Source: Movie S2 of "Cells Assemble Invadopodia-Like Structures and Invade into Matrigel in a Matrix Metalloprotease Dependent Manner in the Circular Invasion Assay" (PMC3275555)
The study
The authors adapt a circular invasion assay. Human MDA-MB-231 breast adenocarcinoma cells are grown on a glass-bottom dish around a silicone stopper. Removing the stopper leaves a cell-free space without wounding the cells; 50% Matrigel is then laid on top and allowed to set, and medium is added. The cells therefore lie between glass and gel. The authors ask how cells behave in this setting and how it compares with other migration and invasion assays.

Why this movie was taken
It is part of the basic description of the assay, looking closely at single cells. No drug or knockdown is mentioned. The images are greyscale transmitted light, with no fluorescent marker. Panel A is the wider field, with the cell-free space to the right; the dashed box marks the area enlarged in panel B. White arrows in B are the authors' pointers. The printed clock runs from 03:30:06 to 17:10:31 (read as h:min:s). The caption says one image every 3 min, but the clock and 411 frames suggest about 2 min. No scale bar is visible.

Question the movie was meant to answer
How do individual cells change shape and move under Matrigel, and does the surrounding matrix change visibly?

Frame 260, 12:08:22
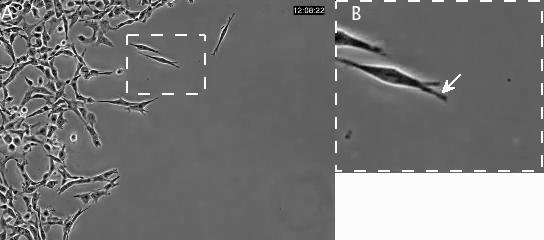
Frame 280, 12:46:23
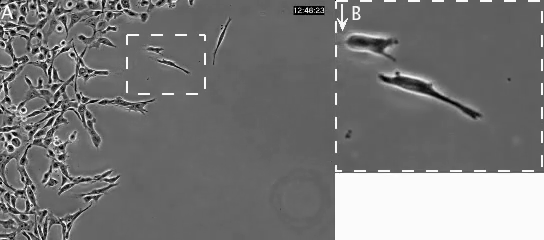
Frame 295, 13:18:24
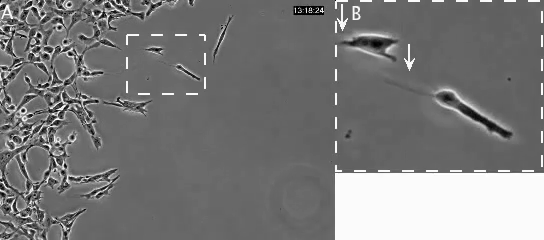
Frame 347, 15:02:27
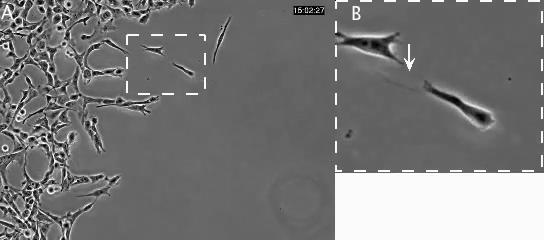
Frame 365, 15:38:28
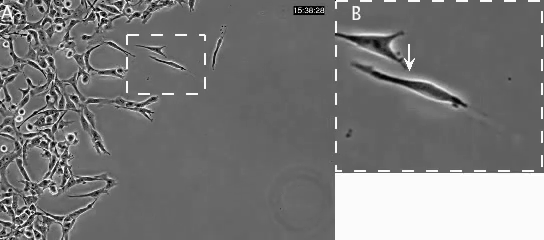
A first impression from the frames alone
The follower cell appears to retrace the lead cell's old course before it reaches the visible trailing line. Seen: around frames 258-270 (about 12:04-12:26) the lead cell's long rear runs out of the enlarged area on the population side. About four hours later (frames 395-411) a second spindle comes in at nearly the same place and angle, and its forked front stops at the far end of the lead cell's line. The notes say it had not yet entered the path, but the overlap with the earlier lead-cell position suggests it may already be using vacated, almost invisible track. Established: tumour cells can follow microtracks made by others. Inference: one lone cell's repeated shuttling could prepare a route for a second cell without cell-cell adhesion. Residue, a shared chemical gradient or chance are alternatives.

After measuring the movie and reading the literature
Second cancer cell enters path an earlier cell used
Under a gel, one of two cancer cells that came near another cell's well-used path crossed fresh gel and moved into that path, and it also put a side arm into a different cell's path that had been empty for about ten hours.

Under Matrigel, one lone breast cancer spindle shuttles repeatedly along a single course, and near the end of the movie a second spindle arrives behind it. Was the newcomer already using the first cell's path? This rests on one follower in one movie. A proper test would need many followers and a labelled gel, and could not be run. Of two cells that came close to the lead's track, one entered; the upper forked cell came within 2-3 pixels and never did.

For the one that entered, the overlap is real. Inside the enlarged view 98.6% of its outline lies within the lead's accumulated footprint, and displacing the outline by 12 to 14 pixels abolishes this. It reached the visible trailing line only in the last frames.

The first reader's wording needs narrowing. The newcomer crossed unused gel first: 1% of its body at panel A x=122-137 lay on other cells' old positions, and 91% beyond x=143. It entered along the edge of the lead's course, 4-6 pixels off centre, before converging. And the space had not been empty for four hours; the lead had used half of it at frame 379 or later.

A second match had been missed. The newcomer forks, and one arm lies 93% within a different spindle's old position, with axes 3 degrees apart. That spindle had left the spot at frame 55, about 10.6 hours earlier by the clock. Random placement gives such overlap in 0.9% of trials, but the arm was chosen after looking.

Counting only other cells' tracks, 251 of 615 pixels newly covered by the follower (41%) were on old track, against 18% of the available rim. Leaving out the side arm, it was 104 of 460 (23%) against 11%. Displaced maps of old tracks gave no comparable excess. A pooled test over the sparse gel is stronger, and the 2D movie shows nothing similar, but the pooled score mixes in cells retracing their own paths.

So, seen: one cell coming to lie in two used tracks. Untested: why. An open tunnel, deposited material, the retreating lead, or coincidence all remain possible, and nothing shows that shuttling prepares a route or that adhesion is not needed.

The authors already state that following cells fill the micro-tunnels, citing this movie, and Figure 1D ends on this frame. Trail following is shown far more fully in other work. What is left is a measurement and one intriguing fork.

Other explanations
1. Chance convergence of outward-moving spindles (about 0.25). For: one follower, the corridor lies in its way, the nulls ignore shared direction, the side arm was picked after looking, and the other nearby cell did not enter (0 entries). Against: two arms match two separate old tracks.
2. Attraction to, or pulling by, the retreating lead (about 0.1 alone; may coexist). For: the lead's rear was at B x=14-18 in frames 373-379 and withdrew as the follower advanced. Against: the side arm lies in the track of a cell gone from that spot since frame 55.
3. Deposited residue rather than an open tunnel: a form of track re-use, not excluded by phase contrast; such trails guide cells elsewhere.
4. Drift or segmentation artefact: unlikely; drift corrected, neighbouring cell gives 0%, overlap collapses with an 8-14 px displacement.

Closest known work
PMC3275555 (source, opened): nearest; same movie, and already says followers fill micro-tunnels. Left as new: the measured overlap, the non-entering neighbour, and the fork with one arm in a track vacated about 10.6 h earlier.
PMC7190671 (opened, passages): HT1080 cells protrude towards and migrate along exosome trails in 2D and 3D collagen, median pathfinding index near 1, 186 cells in the 2D set; a far stronger demonstration, with the trail itself imaged; other cell line and gel.
PMC10431708 (opened, passages): MDA-MB-231 cells follow membranous tracks left by fibroblasts on glass; same follower line, different track maker.
PMC8257581 (opened, passages): MDCK cells oscillate within and extend their own long-lived footprints on 2D micropatterns; resembles the lead's shuttling.
PMC10729874 (search abstract only): MDA-MB-231 in prefabricated collagen microtracks.

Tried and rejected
Four-hour vacancy: rejected; the lead was back until frames 379-387. Upper forked cell as follower: rejected; 0 entries in all frames. Enrichment run in a check void (dilation setting filled the image), repeated in a check. Frame 104 as last use of the side track came from the spliced frame; corrected to frame 55. First follower-only test (ratio 5.0) could count the follower's own early positions as old track; replaced by a check (ratio 3.2). An earlier figure of 25-51% of the body on prior positions has the same flaw and is replaced by a check. Movie S7 viewed, not scored.

